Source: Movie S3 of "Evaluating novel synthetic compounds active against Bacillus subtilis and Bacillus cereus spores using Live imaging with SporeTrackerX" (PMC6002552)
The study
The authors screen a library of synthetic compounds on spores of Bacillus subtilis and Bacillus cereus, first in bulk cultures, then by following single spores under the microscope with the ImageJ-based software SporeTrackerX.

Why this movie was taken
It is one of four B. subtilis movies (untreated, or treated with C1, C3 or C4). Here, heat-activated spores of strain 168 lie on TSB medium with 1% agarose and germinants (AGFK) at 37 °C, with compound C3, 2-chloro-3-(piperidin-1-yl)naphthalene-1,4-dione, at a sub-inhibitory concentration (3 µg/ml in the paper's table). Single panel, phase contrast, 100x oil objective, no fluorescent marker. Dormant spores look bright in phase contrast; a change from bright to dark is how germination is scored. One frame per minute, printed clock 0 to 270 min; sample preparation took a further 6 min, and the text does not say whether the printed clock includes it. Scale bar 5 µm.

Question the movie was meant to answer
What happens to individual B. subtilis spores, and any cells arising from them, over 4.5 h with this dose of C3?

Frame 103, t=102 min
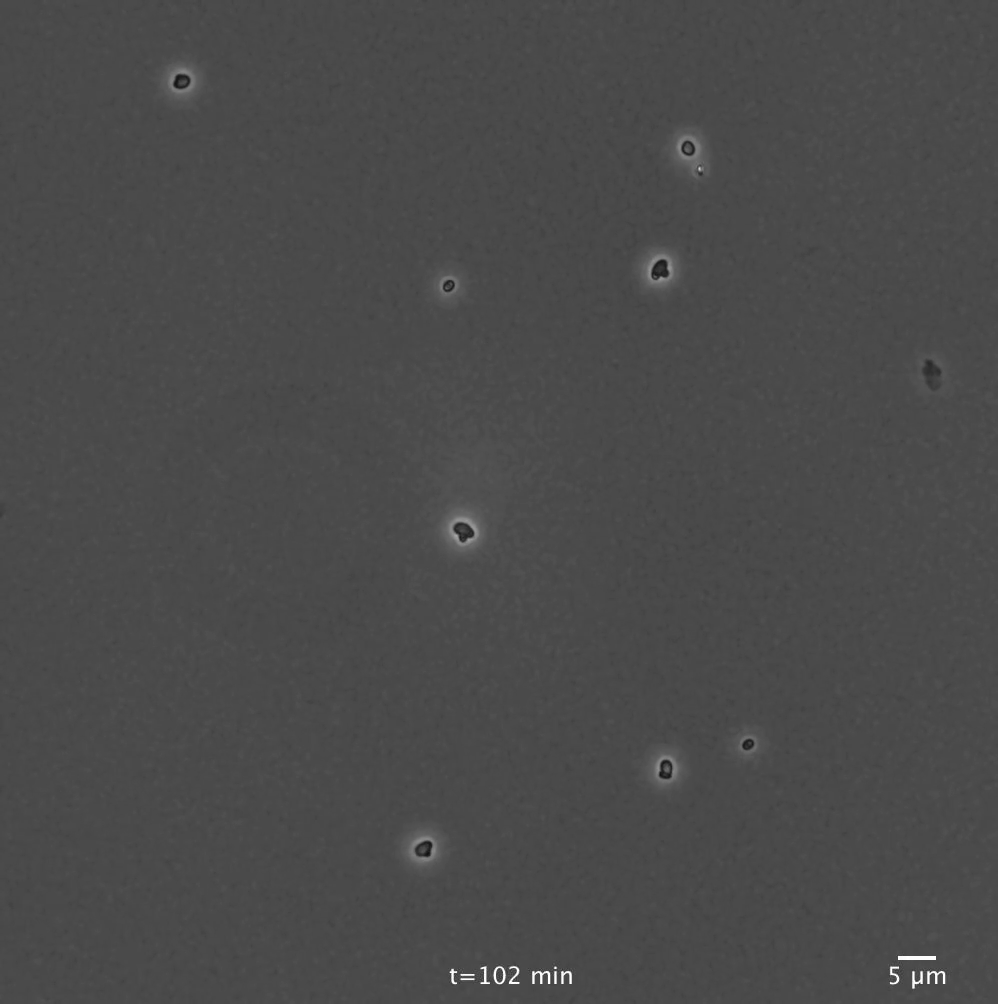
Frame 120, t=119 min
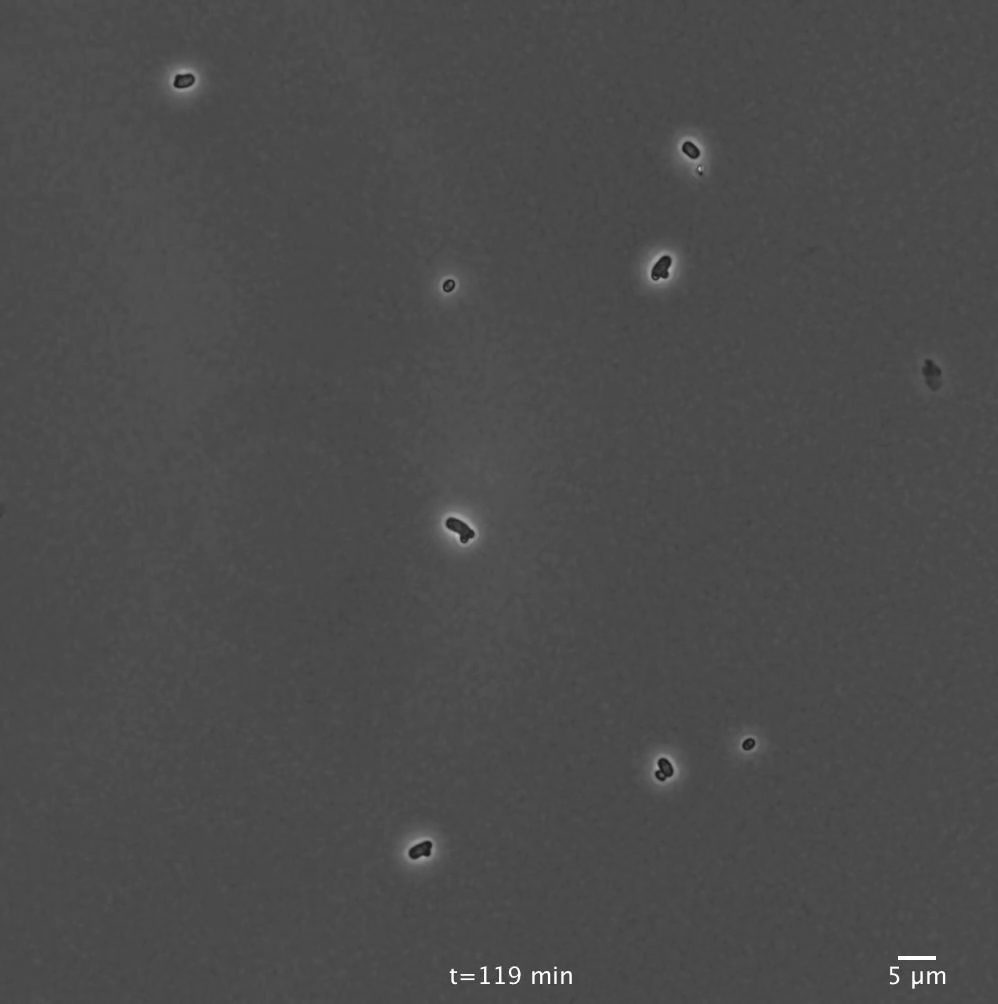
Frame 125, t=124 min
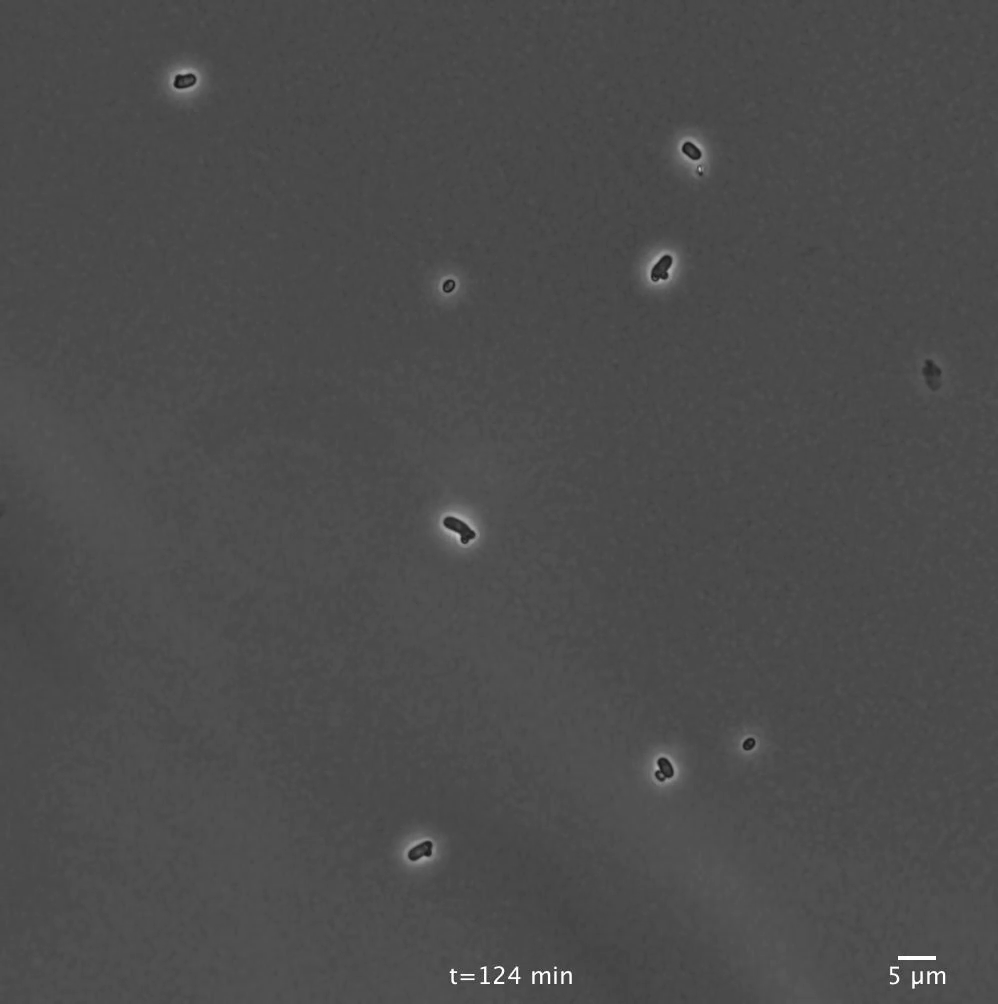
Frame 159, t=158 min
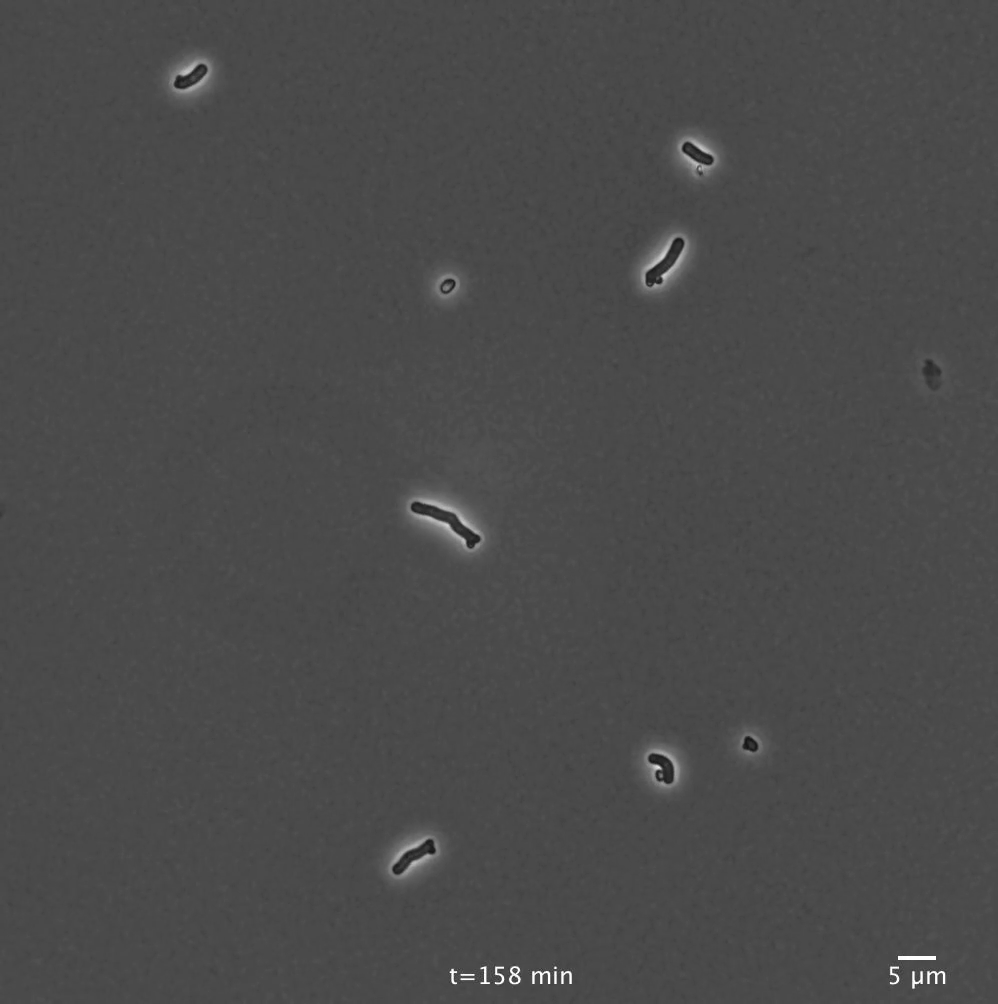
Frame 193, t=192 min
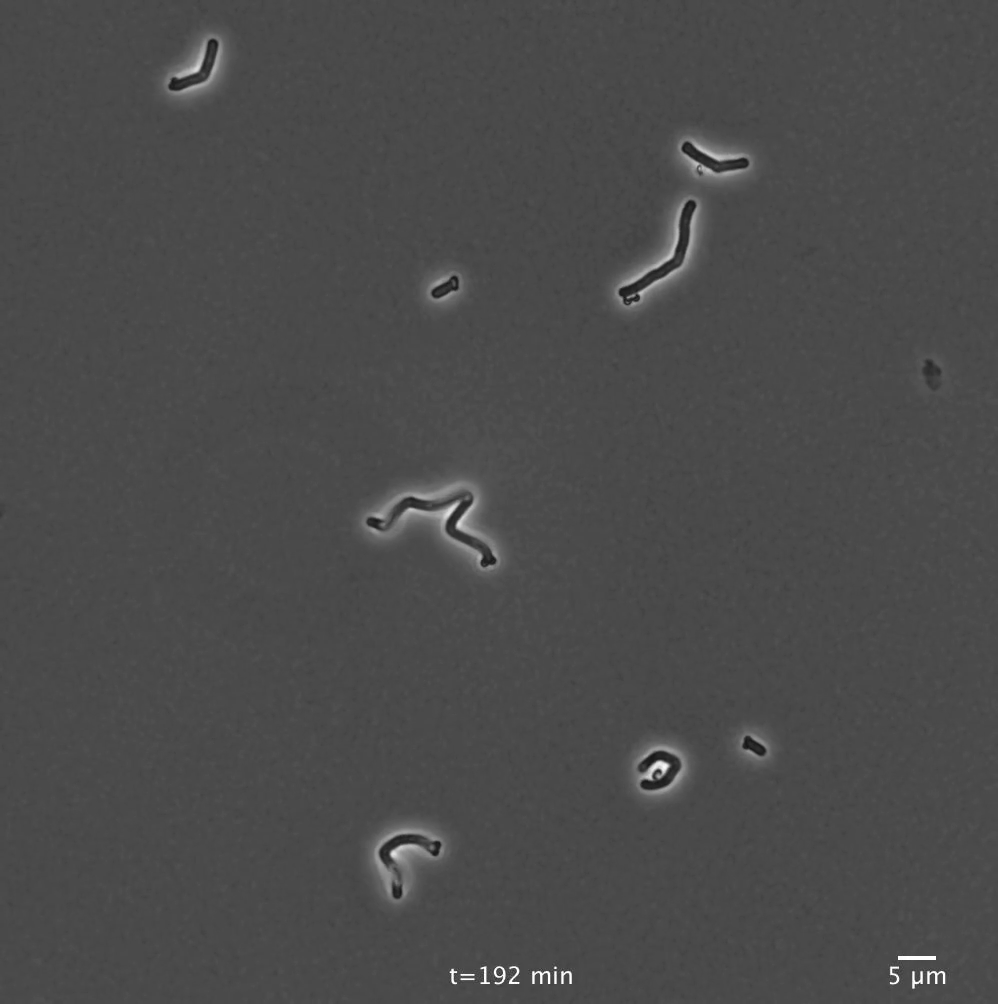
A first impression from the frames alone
A germinated, phase-dark spore becomes phase-pale again while swelling, then turns dark and angular within one minute at coat escape. Seen: the spore is a dark oval at frame 139. It gains a paler, then clearly bright centre through frames 155-170 and is a dark angular body with a coat at one end by frame 178; the notes place the switch between 175 and 176 min. The early germinator did the same about 75 min earlier, so this is not a one-off focus drift. Inference: germination is scored as bright to dark, so a dark-bright-dark path is not covered by that scoring. Three readings compete: (a) biosynthesis inside an unyielding coat raises dry-mass density until rupture lets the cell take up water; (b) the cell grows upright, giving a long optical path and a bright centre, then tips flat; (c) the gap between cell and coat widens. If (a) holds, brightness would report pressure or crowding before coat rupture.

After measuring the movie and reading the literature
Some germinated spores turn pale again before escape
A minority of germinated Bacillus spores, with or without drug, become pale a second time in phase contrast shortly before the cell leaves its coat and then darken; single-plane movies cannot say whether the cell is growing out of the focal plane or becoming denser, though its last minutes look like a cell end poking out of plane.

First, what could not be tested: these movies have one focal plane, no dye and no quantitative phase image, so the cause of the brightening is inferred, not shown.

The observation holds. The late spore germinates at frames 68-72, is darkest near frame 138 (about 0.80 of background), then grows pale for nearly 40 minutes until its brightest point is 2.9 times background. Between frames 176 and 177 it becomes a dark, angular rod with its coat at one end. The lower-left early spore does the same at frames 77-100. Fixed debris stays equally sharp through both events, neighbours do not brighten with the target, and no frames repeat. This is not focus drift.

It is uncommon when strong, and not special to C3. A rise of at least 0.1 was measured in 23 of 52 spores, including 5 of 12 untreated; a rise above 0.3 in only 4 of 52, two treated with C3 and two untreated.

While the target brightens, its projected growth slows from 0.67 to 0.20 per hour, and on escape its area (230 px) returns to the earlier trend (213 px predicted). Growth was hidden from the outline: either stored as density or directed along the optical axis.

For the last minutes, geometry is the better reading. One untreated spore shows a blurred pole outside its coat for about ten minutes before a flat rod appears along that line. Halo asymmetry grows late in 3 of 4 strong spores. Two C3 neighbours are pale while partly out of the coat, so an intact coat is unnecessary.

The early phase speaks against a simple tilt. In the target and in that untreated spore the brightening begins while the halo is still unchanged, and a fourth strong spore never becomes more asymmetric. Two of three spores that do not rebrighten are asymmetric anyway, so only the change over time counts. Nor does rebrightening predict the area jump at escape (rho 0.06). I therefore give 55% to out-of-plane geometry (symmetric thickening, then a protruding end) and 30% to rising density as the main cause.

The source paper scores one bright-to-dark change and coat shedding. Its Figures 3, 5, 6 and 8 and the supplement parts read do not report a second brightening. The nearest paper opened, SporeTracker 2013, reports the area jump at burst; the second pale phase is what is left. Confined yeast do become denser, which makes that rival reasonable. Practical point: spore brightness late in outgrowth should not be read as dormancy. A z-stack or quantitative phase imaging would decide the cause.

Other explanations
(a) Dry-mass density rises in an unyielding coat and falls by water uptake at rupture: about 30% as main cause, and it may contribute to the early symmetric phase. FOR: brightness rises while projected area stalls (0.67 to 0.20/h), and area after escape (230 px) returns to the earlier trend (213 px); early brightening is symmetric; the lower-left spore brightens at near-constant footprint. AGAINST: hidden growth along z predicts the same numbers; paleness also appears in 2 cells partly out of the coat; 1 untreated spore shows an out-of-focus pole. Density was not measured.
(b) Pure upright-rod-then-tip as in the first reader's wording: about 20% of the probability (inside the 55% above); not supported for the early phase. Symmetric thickening along z without denser contents takes the rest and cannot be told from (a) in one plane.
(c) Widening gap between cell and coat: about 5%. The signal is a compact bright peak (2.9 times background, against a halo of about 1.5) with no second inner outline.
(d) Focus drift, scaling or repeated frames: about 2%.
(e) C3-specific cause: about 5%; 5 of 12 untreated spores show a rise and 2 of 12 a strong one. Whether C3 strengthens it is untestable with 7 spores in one field.

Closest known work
Nearest opened: PMC3607599 (passages), SporeTracker 2013, B. subtilis by phase contrast with brightness and area traces. Same: the jump-like area increase at burst or coat loss. Different: only a single brightness drop is described in the passages read; its Figure 2 could not be viewed. What is left as new: a second pale phase before escape, with timing and counts.
PMC11809470 (opened, first part): confined yeast, quantitative phase imaging shows dry-mass density rising under growth-induced pressure. Same as the mechanism of rival (a); different organism, device confinement, true refractive-index measurement.
PMC4670213 (opened, passages): DIC intensity of single germinating spores; no rise before emergence in the passages read.
PMC5603902 (not opened, abstract): E. coli turned vertical in an optical trap; only shows that orientation matters for imaging.
Seven searches found no report of a second brightening; they match titles and abstracts only.

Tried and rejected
Corrections to my first draft: strong rises are 4 of 52, not 5; my first debris focus control was aimed at empty background (confirmed) and was replaced there by the true debris; the 'speck' control in a check was spoiled by a growing cell. Static halo asymmetry and an eccentric bright spot were dropped as evidence because two of three non-rebrightening controls show them too. Expected link between rebrightening and area jump at escape not found (rho 0.06, n = 52), although area jump goes with darkening (rho 0.50). Three crops at wrong coordinates discarded; fixed-threshold outline failed when the ring opened and was repaired. The target's automatic escape time in a check (168) is a tracking break; true switch 176 to 177. One script failed before finishing and was rerun as a check.

